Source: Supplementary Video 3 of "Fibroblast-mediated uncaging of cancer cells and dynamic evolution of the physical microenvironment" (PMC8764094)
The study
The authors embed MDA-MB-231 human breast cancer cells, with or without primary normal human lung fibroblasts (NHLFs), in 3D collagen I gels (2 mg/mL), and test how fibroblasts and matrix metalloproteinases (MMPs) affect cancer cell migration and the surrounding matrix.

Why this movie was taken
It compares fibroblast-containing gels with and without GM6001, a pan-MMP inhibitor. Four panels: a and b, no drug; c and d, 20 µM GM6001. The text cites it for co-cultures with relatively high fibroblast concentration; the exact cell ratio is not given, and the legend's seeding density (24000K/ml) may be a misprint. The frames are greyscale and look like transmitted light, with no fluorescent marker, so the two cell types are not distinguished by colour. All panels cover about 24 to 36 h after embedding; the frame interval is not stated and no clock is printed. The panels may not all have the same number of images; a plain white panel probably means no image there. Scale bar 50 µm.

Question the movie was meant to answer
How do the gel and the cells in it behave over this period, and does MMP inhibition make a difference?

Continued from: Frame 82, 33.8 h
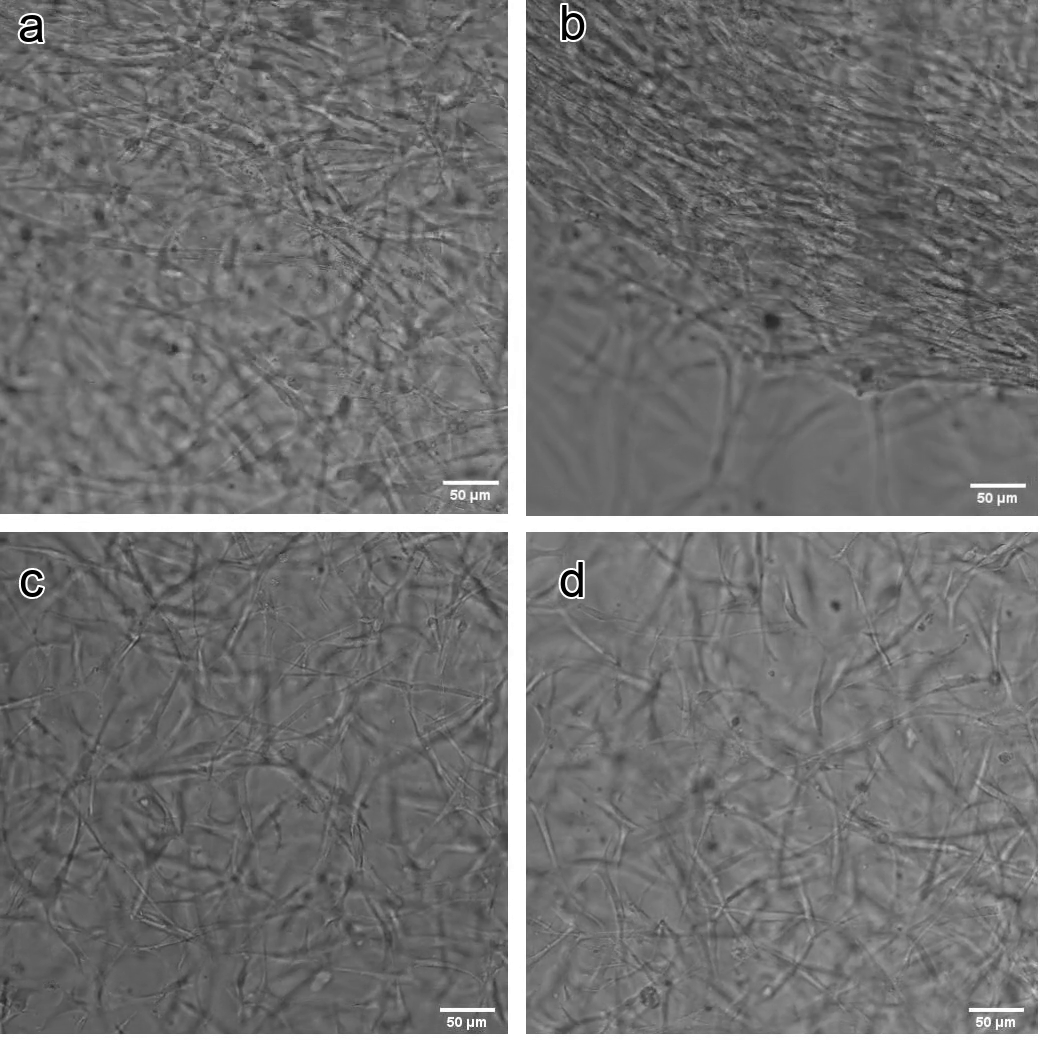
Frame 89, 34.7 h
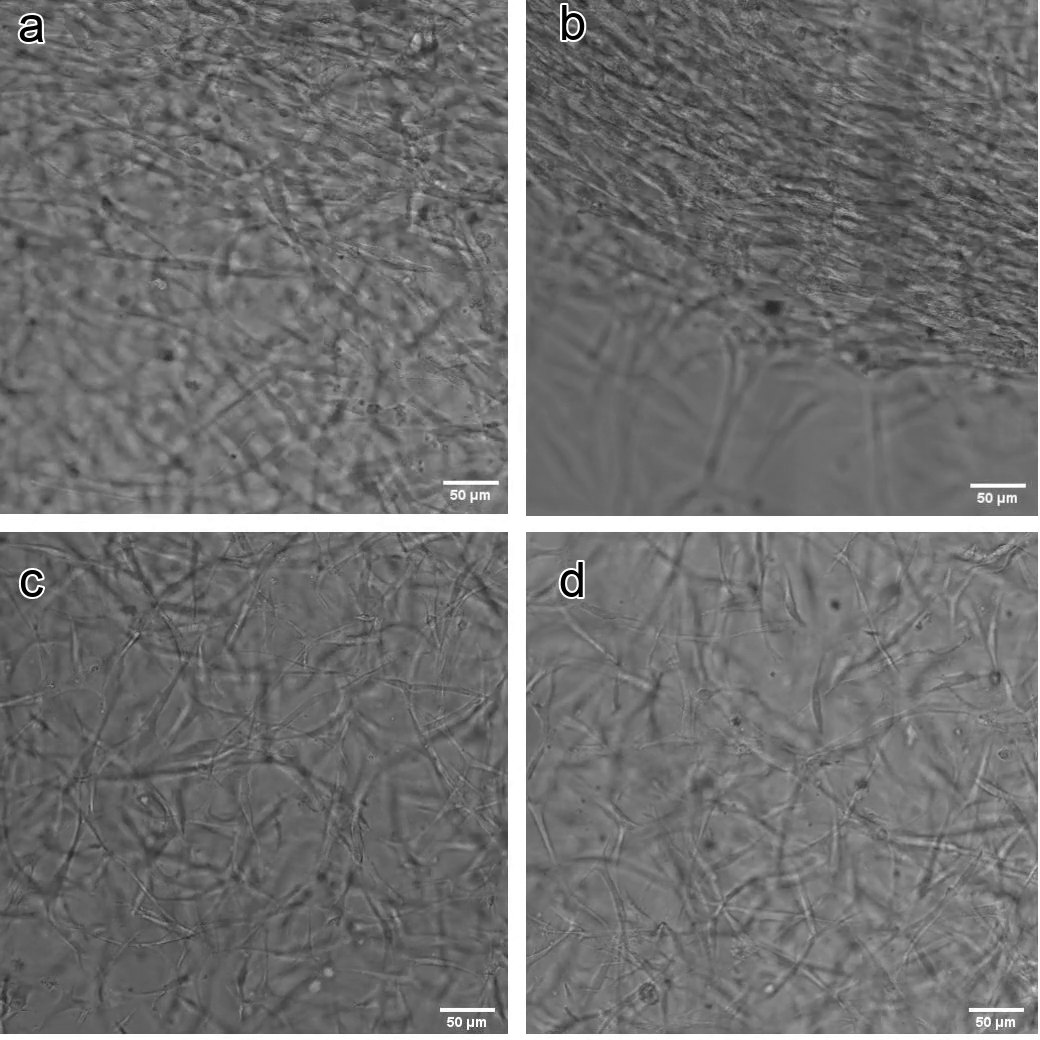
Both untreated gels are still contracting, gel a now faster than gel b. In gel a, a rounded cell in the upper right is carried about 25 µm down toward the middle, cells in the centre and upper left about 15 µm the same way, and a dark cell lower down only 5 to 10 µm. This displacement builds steadily, and its gradient means the matrix between the cells is still being squeezed, which neither stage nor focus drift would produce. Many spindles still change focus, so the movement also includes depth. Linked fibrils transmitting the pull of many cells are the likely cause.

In untreated gel b, the dark rounded body and the margin each advance only 10 to 15 µm. This return to a slow creep fits the earlier jump being a local release. The blurred strands outside it barely move.

GM6001 gels c and d remain stable. Two-against-two makes an MMP contribution more plausible, but cell density and anchorage could still differ.

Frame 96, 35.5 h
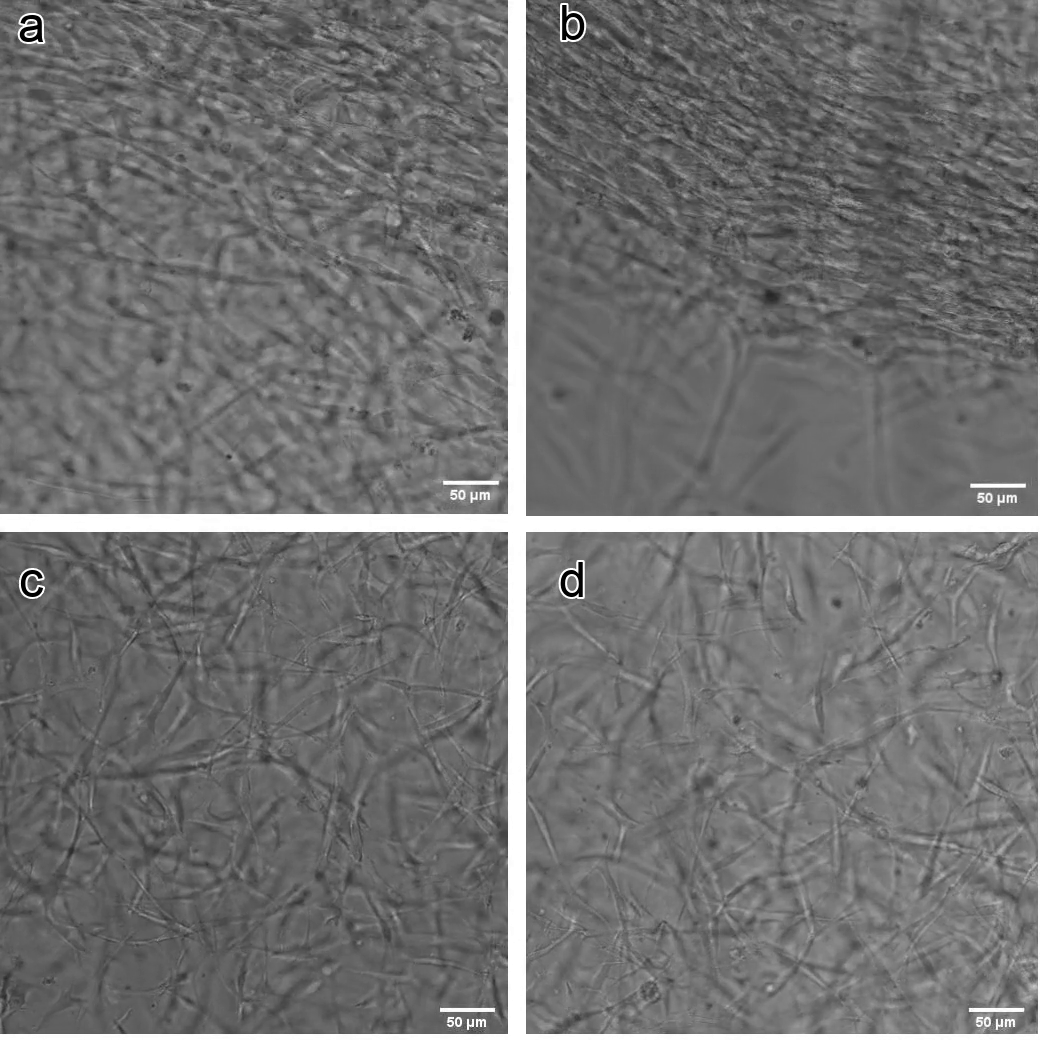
Untreated gel a keeps contracting, now pulling material in from beyond the field. A bright cell in its upper right is carried about 25 µm toward the middle and downward, and dark rounded clumps, probably dead cells or debris carried passively, enter from the right edge from about 34.9 h and keep travelling inward. Cells in the lower left move only about 5 to 8 µm, so the matrix between is being squeezed. Spindles in the upper and right parts lie increasingly parallel along one diagonal, as earlier in gel b. Compression and tension guidance could both align them; some depth shift may contribute.

In untreated gel b, the dark rounded body advances only about 10 µm and the dark knot about 13 µm, a slow creep. The margin bows inward between two clearer strands whose outer parts barely move. They are probably tethers still resisting the cells' pull.

GM6001 gels c and d remain stable while individual spindles change. The contrast fits MMP-assisted compaction, without showing how MMPs contribute.

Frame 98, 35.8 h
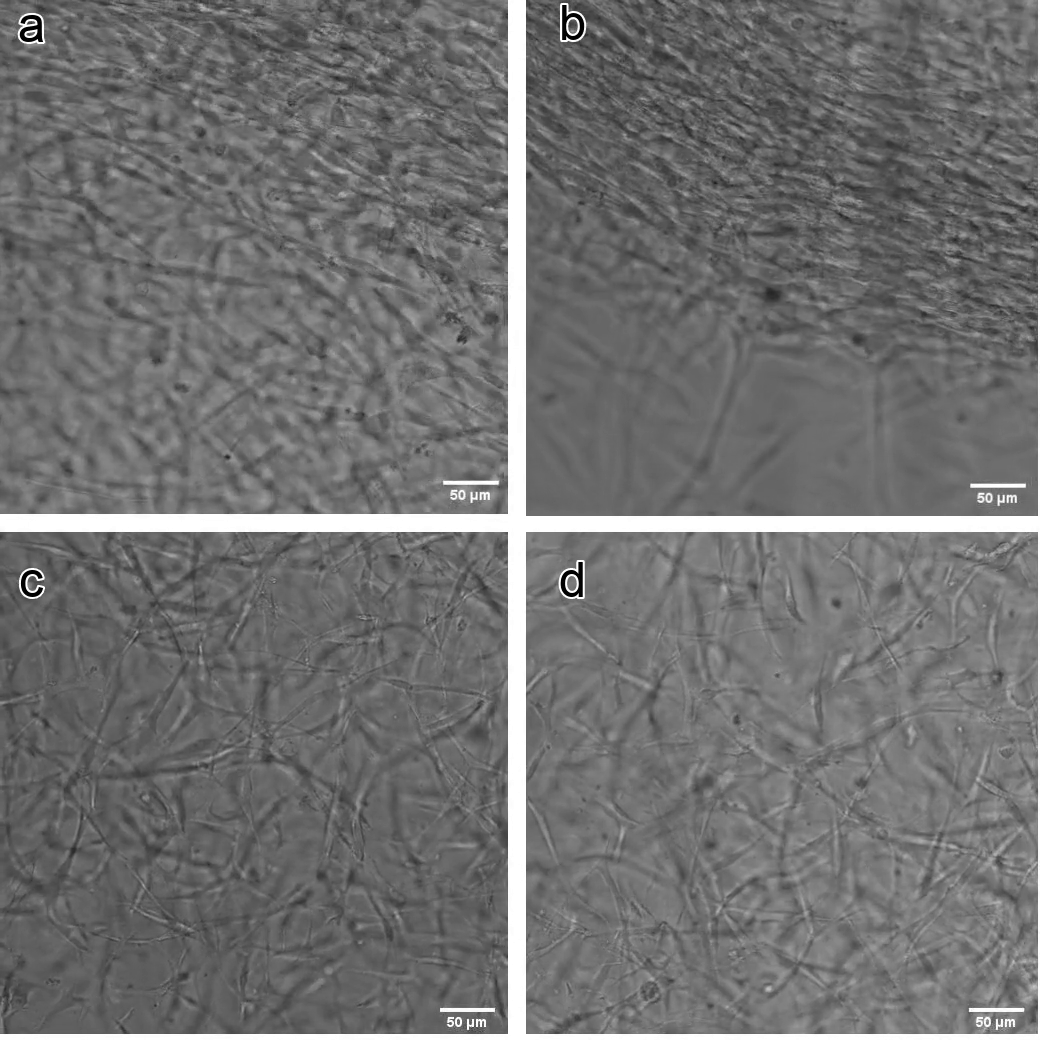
Untreated gel a is still compacting, and the strain remains uneven. The dark clumps near its right edge are carried about 5 to 7 µm inward and small dark bodies in the upper part about 4 to 6 µm, while those in the lower left move only 1 to 2 µm. Only one new image falls in this interval, about 13 minutes after the last, so this is close to the preceding pace rather than a jump. The bright cell in the upper right fades as neighbouring diagonal spindles sharpen, so the compressed layer is probably also shifting in depth, though focus drift may add to this.

Untreated gel b keeps creeping: its dark body advances about 2 µm and the tissue behind it about as much, nearly the same per image as before, while the outer strands stay put. Packed collagen and the remaining tethers may be opposing much of the cells' pull, but the gel has not visibly come to rest.

The spindles in GM6001 gels c and d hold their positions. Both untreated gels have compacted and neither treated gel has, consistent with MMP activity promoting collapse. The movie cannot separate weakened fibres or anchorage from altered cell traction, and two fields per condition leave density and attachment differences possible.

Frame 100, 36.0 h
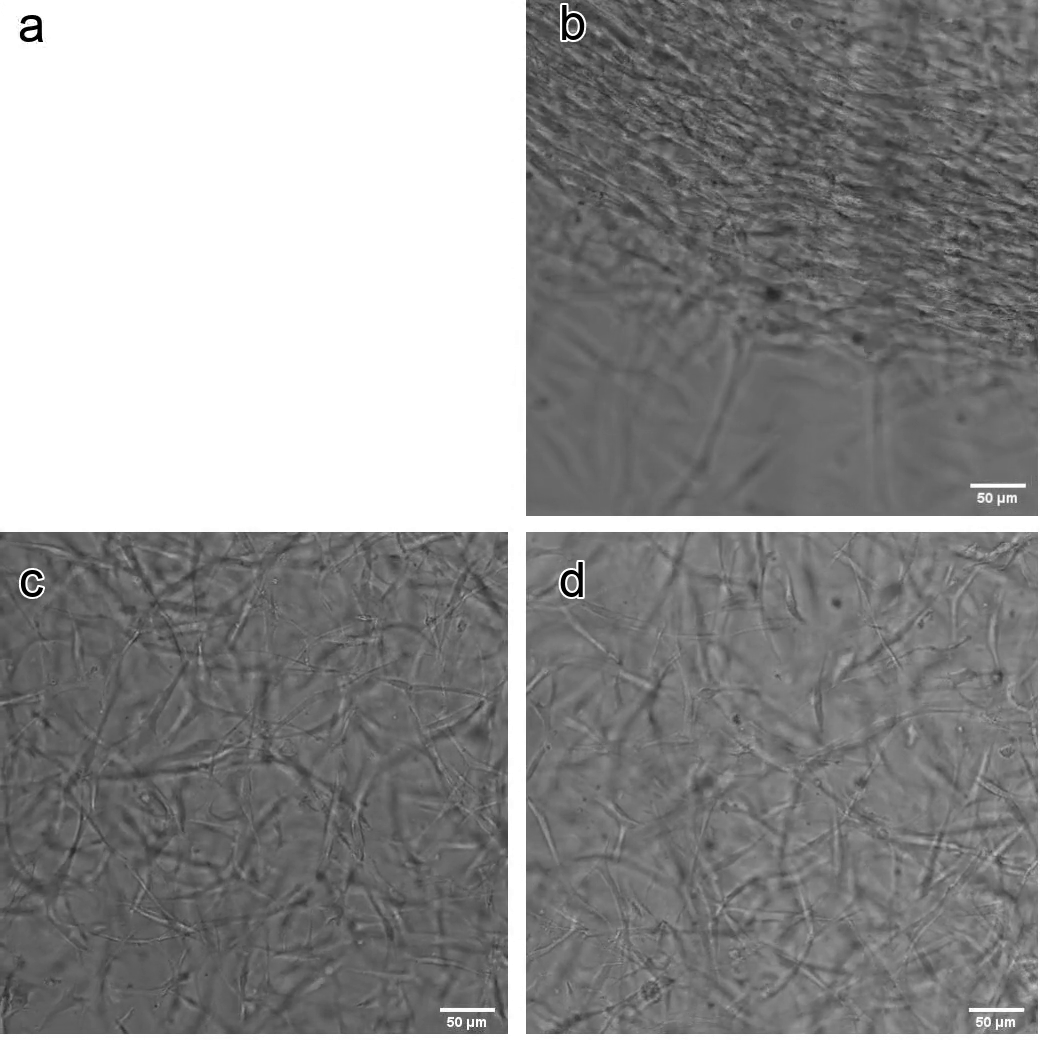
The compacted gel in panel b moves no more than about 1 µm between the last two images, roughly 13 minutes apart, against about 2 µm in the image before. The aligned band and both outer strands keep their places. This fits cell pull being nearly balanced by packed collagen and the remaining tethers, but a single interval cannot show that contraction has ended.

Gel a has no new image after about 35.8 h and its panel is then blank, so its final state is unknown; it was still compacting in its last image.

Spindles in GM6001 gels c and d also stay put, still crossing at many angles and spread through open matrix. Over the whole period, both untreated gels compacted and aligned their cells while neither treated gel did. That supports MMP activity promoting collapse, though not necessarily cell elongation, within the limits already noted. Other work agrees: GM6001, also called ilomastat, significantly reduced contraction of free-floating collagen gels by human Tenon fibroblasts over a week (PMC5713897).

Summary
Cells embedded in collagen pull on linked fibrils, so many cells pulling together can move the whole matrix if its fibrils or anchorage give way. At 24.0 h all four gels hold elongated cells, probably mostly fibroblasts, crossing at many angles. Untreated gel b is already deforming by 25.6 h, beyond a slide of about 8 µm that the other three gels share. From about 26.4 h its free margin sweeps inward, fastest near 27.8 h, leaving a largely cell-free area and packing the cells into a dense band mostly parallel to the edge. Compaction then slows to a creep, interrupted by a probable tether release between 33.3 and 33.8 h, and is slower still, about 1 µm or less, in the last 13 minutes. Untreated gel a holds until about 31 h, then contracts gradually and is clearly compacting by 33.3 h, with cells moving collectively in a graded way and becoming aligned. Its last image, at about 35.8 h, still shows movement, so its final state is unknown. In GM6001 gels c and d, individual cells change shape and position inside stable, open networks throughout. Force is inferred from displacement; cell traction was not measured.

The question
The movie answers partly. Both untreated gels compact and carry their cells with them; neither GM6001 gel visibly does, beyond a small uniform drift. The clearest evidence is gel b at 24.0 against 28.8 h, gel a at 30.5 against 34.7 h, and gels c and d at 24.0 against 36.0 h. This supports MMP activity promoting collapse, while cells elongate and remodel locally without full MMP activity. It agrees with other work in which GM6001 (ilomastat) reduced contraction of collagen gels by Tenon fibroblasts (PMC5713897). GM6001 need not abolish cell pull: the legend of this study's Supplementary Video 4 reports strong gel contraction just after embedding with or without it. Two fields per condition, differing onset and unknown local density or anchorage limit the comparison, and GM6001 might delay rather than prevent collapse. Individual migration was not tracked, and in untreated gels it is confounded by matrix movement; the two cell types cannot be separated.

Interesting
First, the untreated gels yield differently: gel b is already deforming in the first 1.6 h and then accelerates sharply, while gel a stays quiet until about 31 h, some 6 h later, and contracts without a comparable burst. This could mean collapse needs a threshold of weakened matrix or anchorage, or that gel b happened to be imaged near a margin that came loose; I am moderately sure of the timing, less of the cause. Replicate whole-gel imaging with timed GM6001 addition or washout, and collagen-cleavage staining, would test it.

Second, strands link gel b's margin to the vacated area, and a dark knot on one jumps about 40 µm in half an hour. They could be cell and collagen tethers that fail locally. I am fairly sure of the jump, unsure of the composition. Collagen reflection imaging and laser cutting of strands would test whether they carry tension.

Third, cells become aligned as the untreated gels compact, abruptly in gel b and progressively across the upper part of gel a, but show no such progressive alignment in the GM6001 gels. Alignment could be passive rotation by the matrix or active guidance by tension; I am confident of it in both untreated gels. Tracking beads and labelled cells during compaction, with myosin inhibited after onset or gels compressed externally, could separate these.

